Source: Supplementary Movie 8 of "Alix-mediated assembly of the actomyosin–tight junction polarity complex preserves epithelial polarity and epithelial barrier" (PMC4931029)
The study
The authors made knockout mice lacking Alix, a multi-domain scaffold protein, and examine brain epithelia in them: the choroid plexus and the ciliated ependyma lining the lateral wall of the lateral ventricles. They use electron microscopy, immunostaining, biochemistry and live imaging, with wild-type mice as controls.

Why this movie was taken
It is part of the examination of motile cilia on ependymal cells. A 200-µm vibratome coronal brain slice from a 1-month-old Alix-/- mouse was kept in prewarmed medium without phenol red and filmed by differential interference contrast (DIC) on a Nikon C1si confocal microscope with a 20x objective. There is one grey-scale panel and no fluorescent marker; grey levels come from DIC contrast, not from a labelled protein. A separate movie shows the wild-type control. The file has 40 frames; frame interval, playback speed and scale are not stated, and no clock or scale bar is seen in the first and last frames.

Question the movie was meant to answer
How do the motile cilia of ependymal cells move in tissue lacking Alix?

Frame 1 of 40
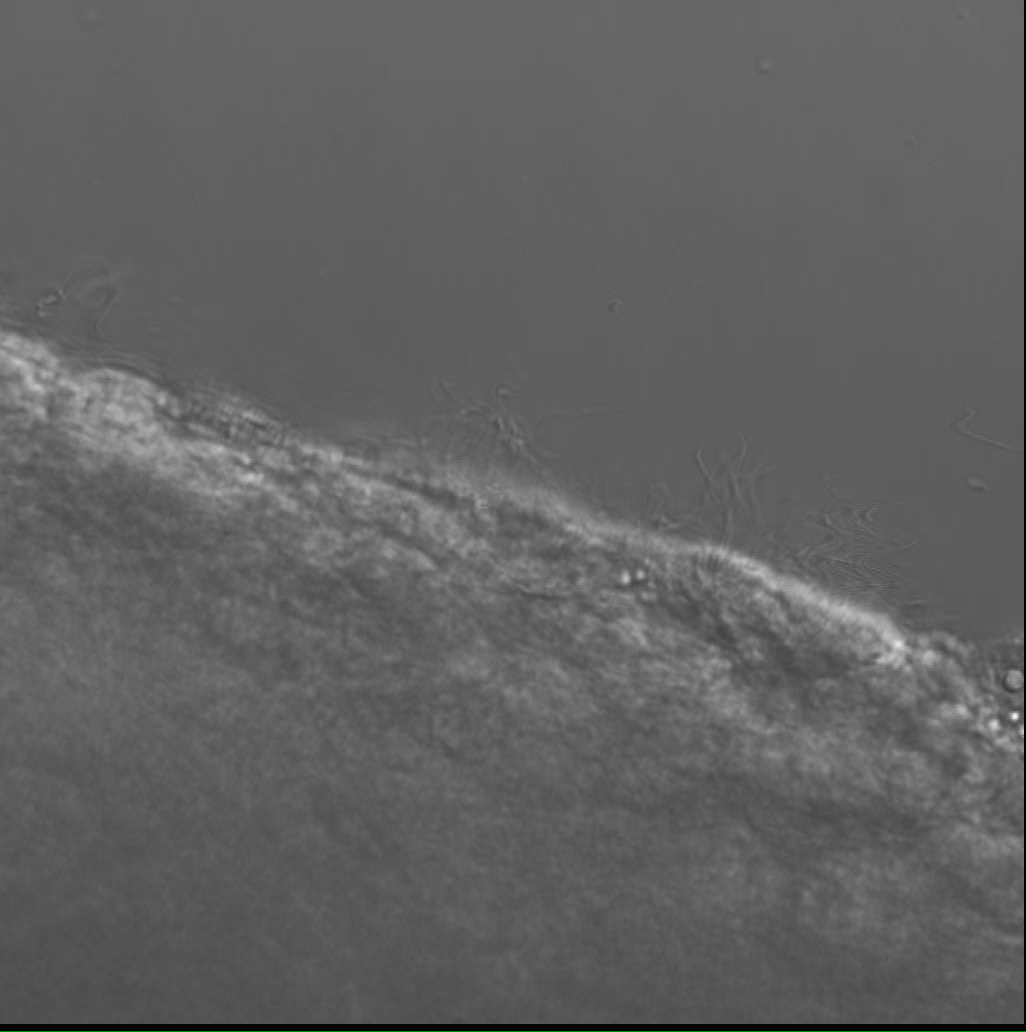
The ventricular wall here is lined by ependyma, a single layer of multiciliated cells between brain tissue and cerebrospinal fluid, seen edge-on where the dense slice meets the clear medium. In normal ependyma, each cell carries a tuft of motile cilia whose axonemal dyneins use ATP to slide microtubule doublets and bend the shaft. The basal bodies sit in an apical actin network and share an orientation, so neighbouring tufts beat in a common direction and push fluid along the wall. Alix is known as an ESCRT-associated scaffold with links to actin. Its loss could therefore disturb the apical surface that anchors and aligns cilia, and the movie asks whether they still beat, and in concert.

In this Alix-/- slice the cells have built cilia: several tufts of long, fine shafts project into the ventricular space, separated by stretches where few are visible. Shafts within a tuft splay and cross, which may reflect poor alignment or simply different beat phases. The zigzag outlines of one tuft suggest cilia moving while the scanning beam built up the image, so their shapes are not literal. One frame cannot establish beat direction or coordination, and sparse stretches could be slicing damage or cilia out of focus.

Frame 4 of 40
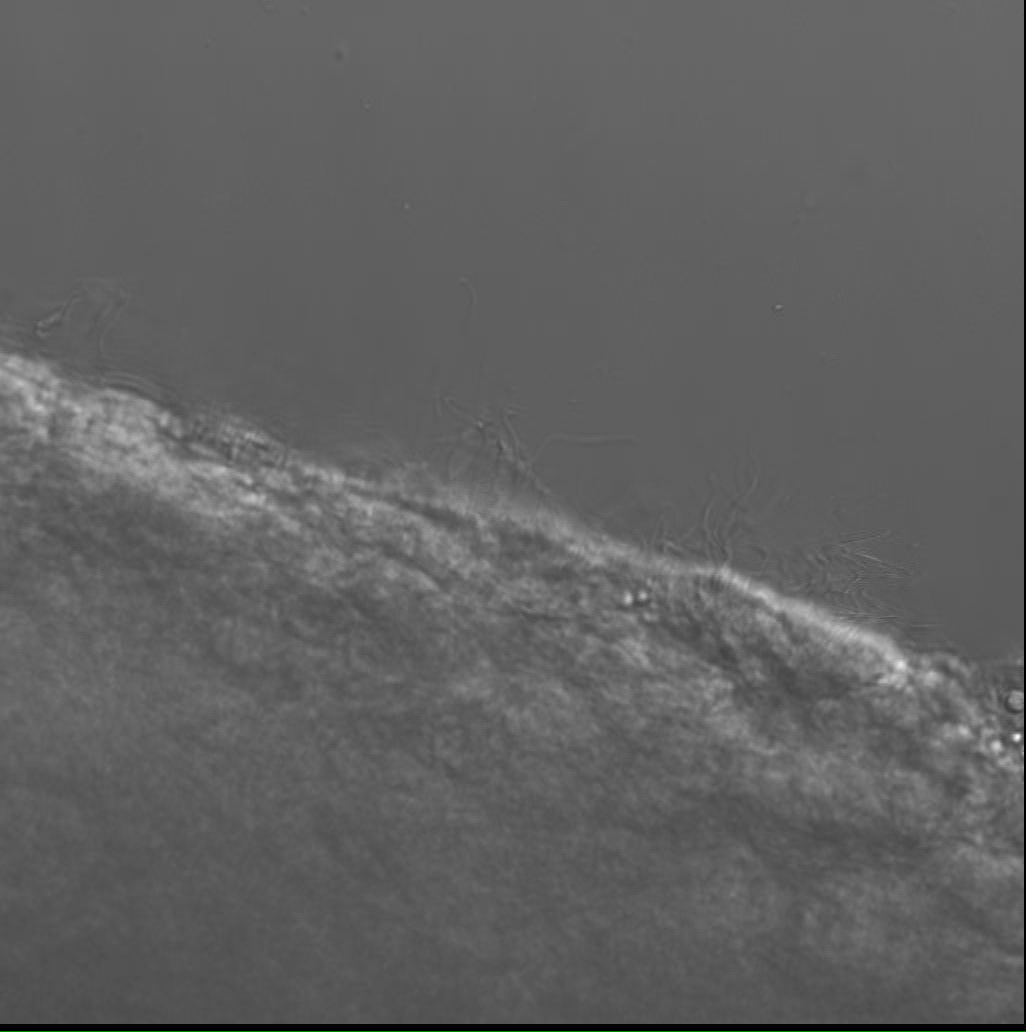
Without Alix, ependymal cilia still move. The middle of the three clearest tufts goes from mostly upright shafts to a splayed fan, then draws toward a peak, then bends to one side, while the wall beneath only drifts as a unit. Changes of shape relative to their own bases suggest active bending, so dynein-driven sliding in the axoneme is probably intact, although passing fluid could push some shafts.

The neighbouring tuft down the wall keeps its zigzag outline in every frame, consistent with repeated reversals within a single scan. Its beat is therefore probably faster than the frame interval, and neither frequency nor stroke direction can be read from successive frames. By contrast, the tuft farther up the wall keeps a partly recognisable core, although its outer shafts change almost completely. A long filament with a curled end stands above it in frames 2 to 4, probably tethered near the wall. These differences suggest uneven motion, but focus or sampling phase could contribute. Particles in the medium are in new places each frame, so the fluid is moving, though not necessarily because of the cilia. Coordination between cells remains unresolved.

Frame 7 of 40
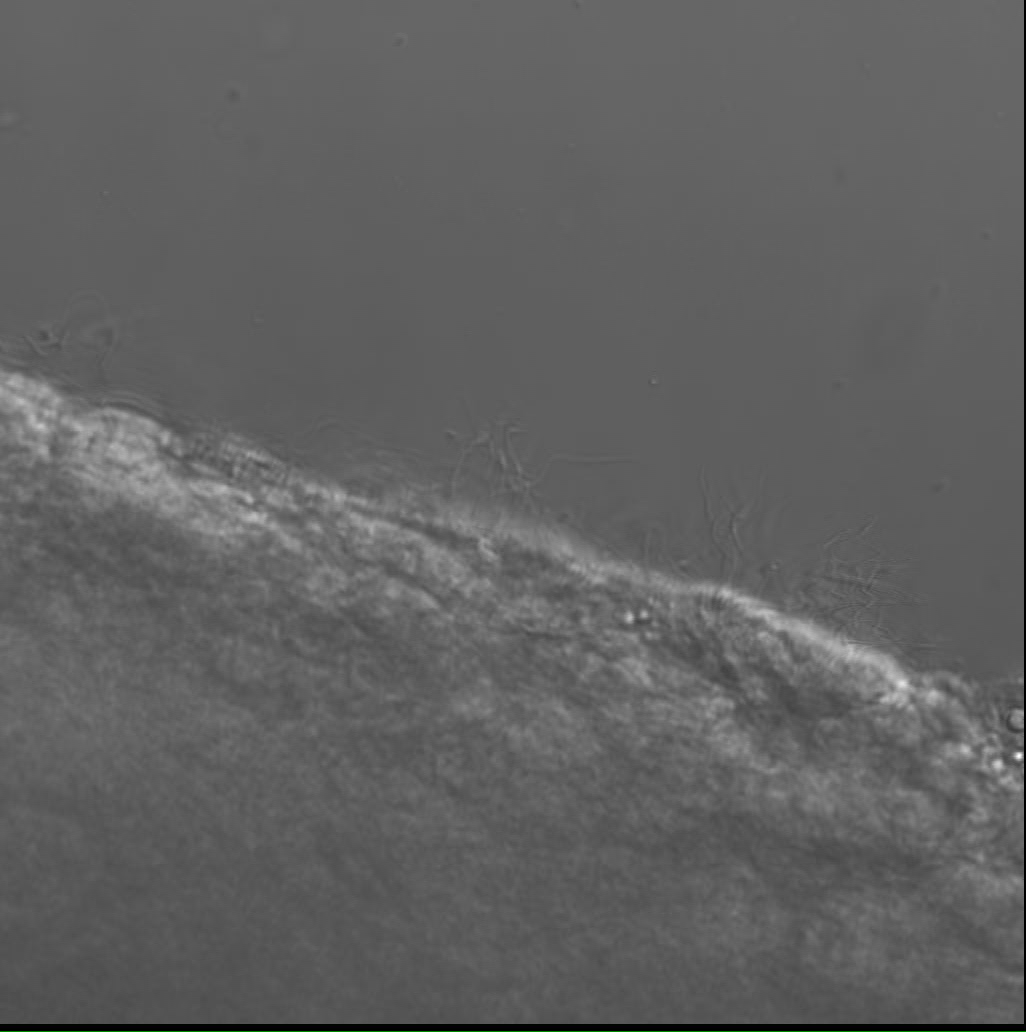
Without Alix, the ependymal cilia keep cycling through bent and upright shapes. In the middle tuft the shafts stand in a fairly tight, upright bundle, then spread into low arcs on both sides of their base in frame 6, and are upright again by frame 7, some with S-shaped curves. This return, with shafts of one tuft bending in opposite directions, fits active dynein-driven beating better than a push from passing fluid. It could also mean the shafts are out of phase or differently aligned, but a single scan does not catch them all at the same instant.

Motion still looks uneven. The tuft down the wall keeps its zigzag outline, so it is probably still beating fast. In the tuft farther up, one long shaft lying away from the core keeps nearly the same course while the shafts around it rearrange. It may be a stalled cilium or an adhering strand. The curled filament above this tuft loops over in frame 5, is fainter in frame 6 and is not seen in frame 7, having left focus or moved away. One rounded body probably blurs out of focus while moving away from the wall and up along it between frames 6 and 7, but one step cannot show whether the beating drives directed flow.

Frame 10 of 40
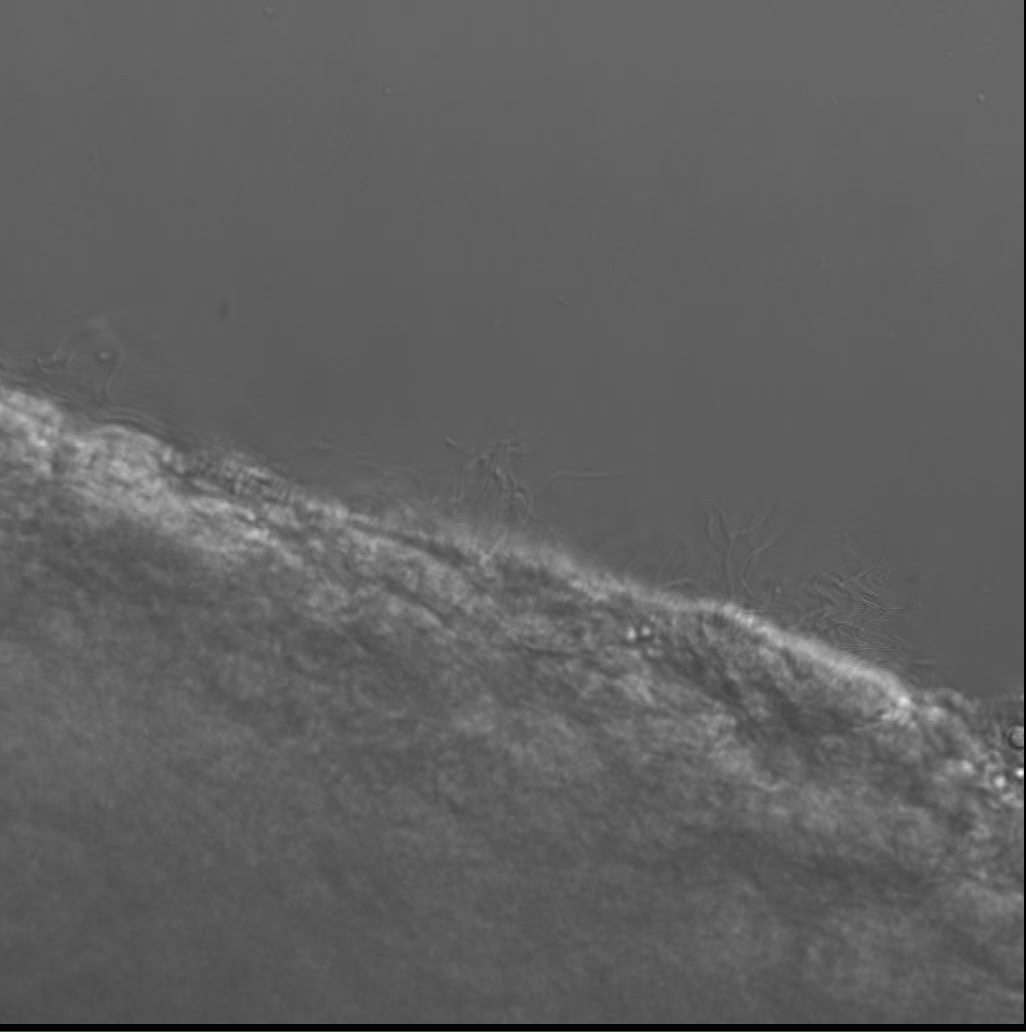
The mutant ependymal cells keep their cilia beating with no sign of slowing, and the middle tuft now shows that its shafts can bend together. From the tight, upright bundle of frame 8, several lean down the wall as nearly parallel curves in frame 9, then spread to both sides with S-shaped bends by frame 10. The parallel curves suggest that at least some basal bodies in this cell are aligned, so splaying alone is weak evidence of misorientation. Differing beat phases, or shafts caught at different moments of the scan, could produce the spread just as well.

The next tuft down the wall still has zigzag outlines throughout, so its fast beating probably continues. Farther up, the outer shafts of the tuft rearrange while the long outlying shaft keeps its course, with the bend near its inner end that it had from the start. Only its outer end lifts a little in frame 8 and settles again. That makes it flexible rather than rigid, but it could still be a weakly moving cilium or a strand tugged by its neighbours. Coordination between tufts remains unresolved.

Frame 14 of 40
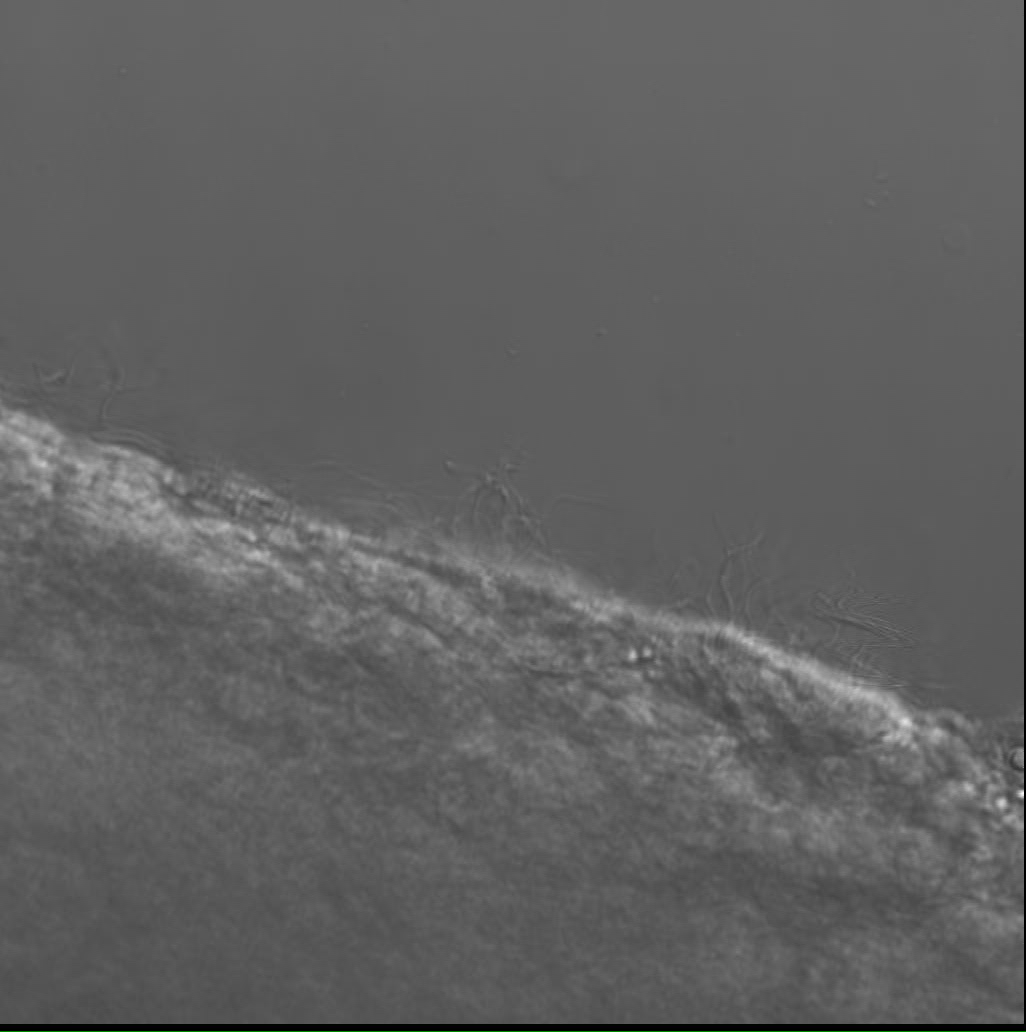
The mutant ependymal cells are still beating their cilia, and the tuft farthest down the wall reverses many times within each frame. Its zigzags persist from frame 11 to frame 14. What looks like a sheaf swept down the wall in frames 12 and 14 is one limb of the same zigzag, drawn as the shafts move during the scan, and not a resting posture. Each back-and-forth takes about a twentieth of the picture height, so roughly twenty beats probably pass while one frame is recorded. The turning points line up across the tuft, so its shafts probably beat largely in step, as expected if many basal bodies in this cell share an orientation. Which way the effective stroke goes cannot be read.

The middle tuft gathers upright, fans out in frame 12, then narrows and bends its tips down the wall by frame 14. With so many beats per frame, comparing these shapes with those next door says little about coordination between cells. Farther up, the core arches to a peak, and the outlying shaft no longer keeps its straight course: its outer part bends toward the wall in frames 12 and 13, partly recovers in frame 14, and stays flexed. It is pliant, and probably moved passively.

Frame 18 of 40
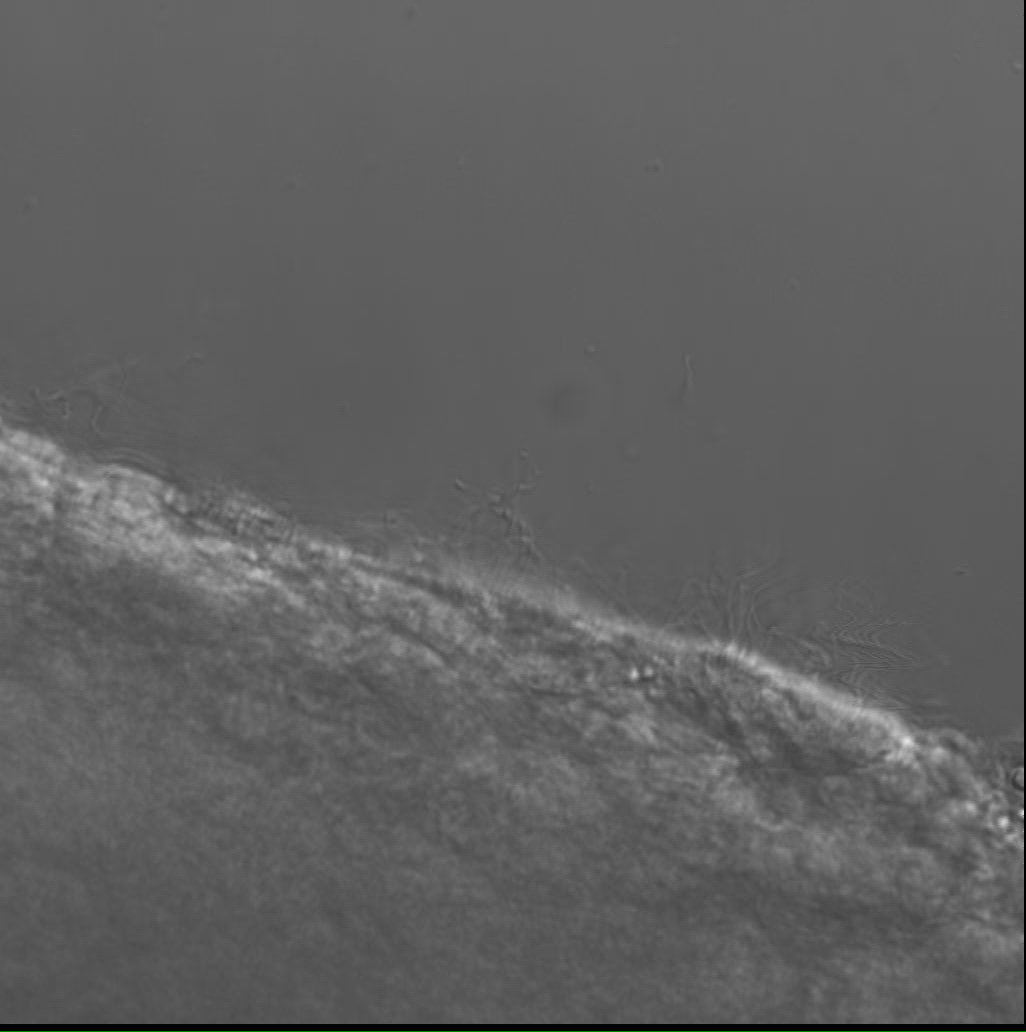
The mutant ependymal cells keep beating, while the long strand beside the upper tuft gives way. Its outer part droops further in frame 15, and by frame 16 it lies in an S against the wall, then forms only a low arch in frames 17 and 18. A shaft that sinks and does not spring back is behaving as a passive strand more than as a beating cilium. It may have stuck to the surface or been drawn in by short cilia there, although rotation out of focus could contribute.

The middle tuft straightens into a tall bundle in frame 15, separates into S-curved shafts by frame 17, and splays with its tips leaning down the wall in frame 18. The tuft below it keeps its zigzags in every frame, with separate hooked outlines in frame 17, so its fast beating continues. Too many beats pass per frame to compare the phases of the two cells. Farther up, the arched core opens into a sparser, branching form, so those shafts also move, perhaps partly passively.

A rounded body, perhaps a shed cell, leaves focus while moving away from the wall and up along it over frames 16 to 18. Its steps are much larger than the drift of the slice, so the fluid itself moves, but a local eddy or bath drift could carry it.

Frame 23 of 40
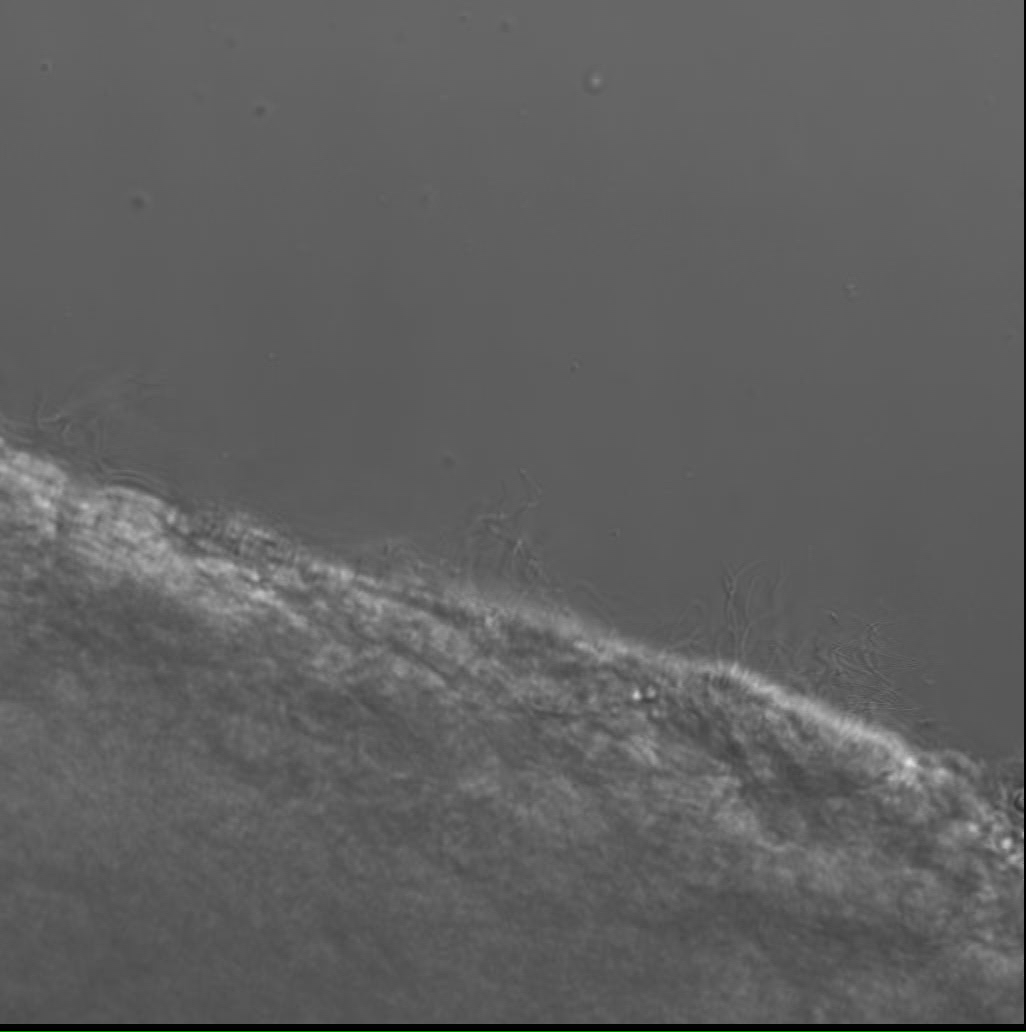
Cells lacking Alix keep beating their cilia. The middle tuft gathers into an upright bundle by frame 19, curves its tips in frame 20, forks in frame 22 and shows a few separate upright shafts in frame 23. The tuft below it remains a set of zigzags in all these frames, including the streaks that seem to lie down the wall in frames 21 and 22. Both limbs of the zigzag are present in each image, so its cilia are sweeping back and forth throughout, and the two cells' phases cannot be compared at this sampling. Farther up, the branching shafts change position above a core that is only partly remodelled. The strand that sank to the wall is faint in frames 19 to 22, then shows again as a low arch in frame 23. It has not risen back into the ventricular space.

A second rounded particle moves away from the wall and up along it over frames 20 to 23, much as the first did, covering around a shaft's length per frame while the slice drifts only slightly. A shared, persistent current is now more likely than a brief eddy, but whether cilia or bath drift drives it remains unknown.

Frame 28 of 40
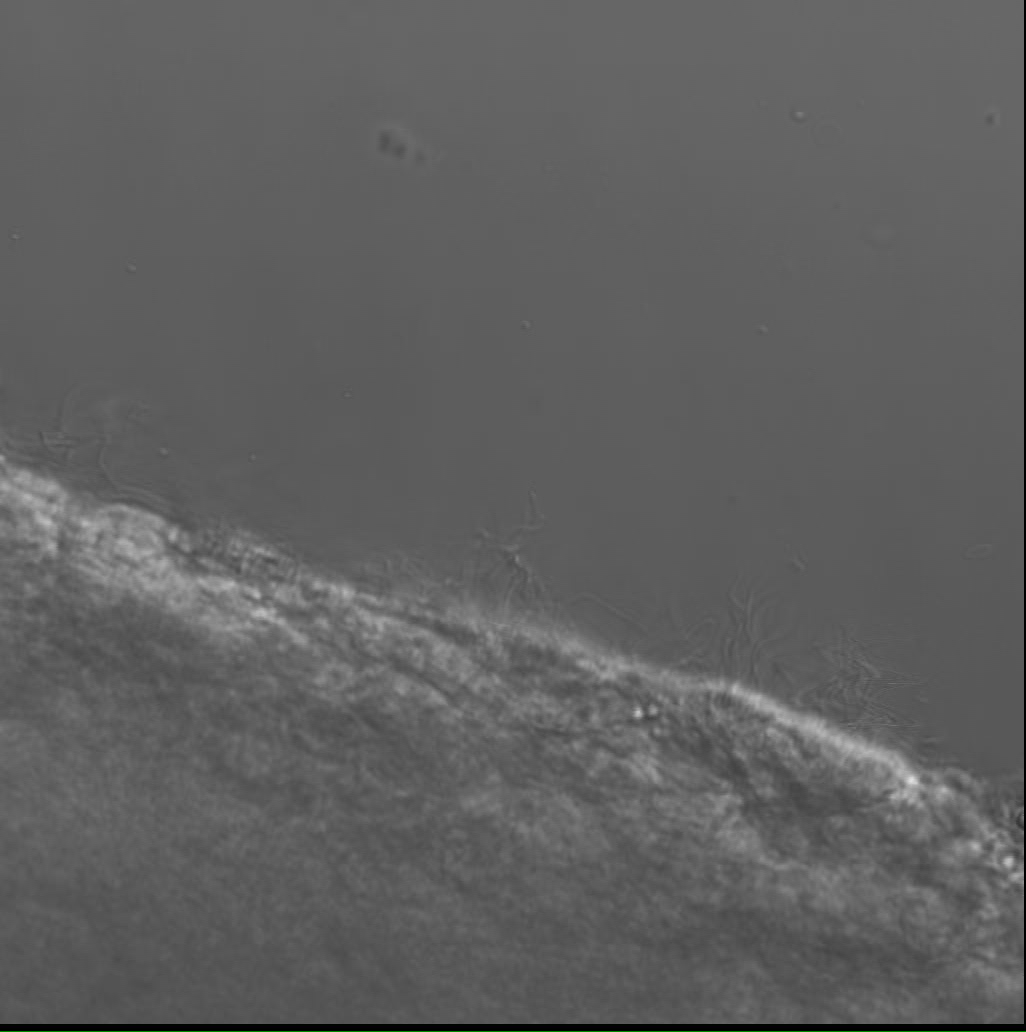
The cilia of these Alix-deficient cells are still moving. The tuft lowest on the wall keeps its zigzags throughout, whether they look like a sheaf, as in frame 24, or like near-horizontal streaks, as in frame 26. These are different slices through the same fast reversal, so they are not changes of posture. Passing fluid could not bend shafts back and forth many times in one frame while drifting steadily, so this is good evidence for active, dynein-driven beating. The middle tuft narrows, forks and takes on S-curves, and it too is different in every frame. Its upright look is no sign of a smaller stroke, because several moments of the beat are probably mixed along each shaft. A hooked shaft just up-wall of it has kept much the same place and shape, and in frame 28 a similar hook lies closer to the tuft. Farther up, branches rearrange around the persistent core, and the fallen strand stays arched over the wall.

A third body, apparently a small cluster, travels away from the wall and up along it over frames 25 to 28, strengthening the case for a persistent current. What drives it remains unknown.

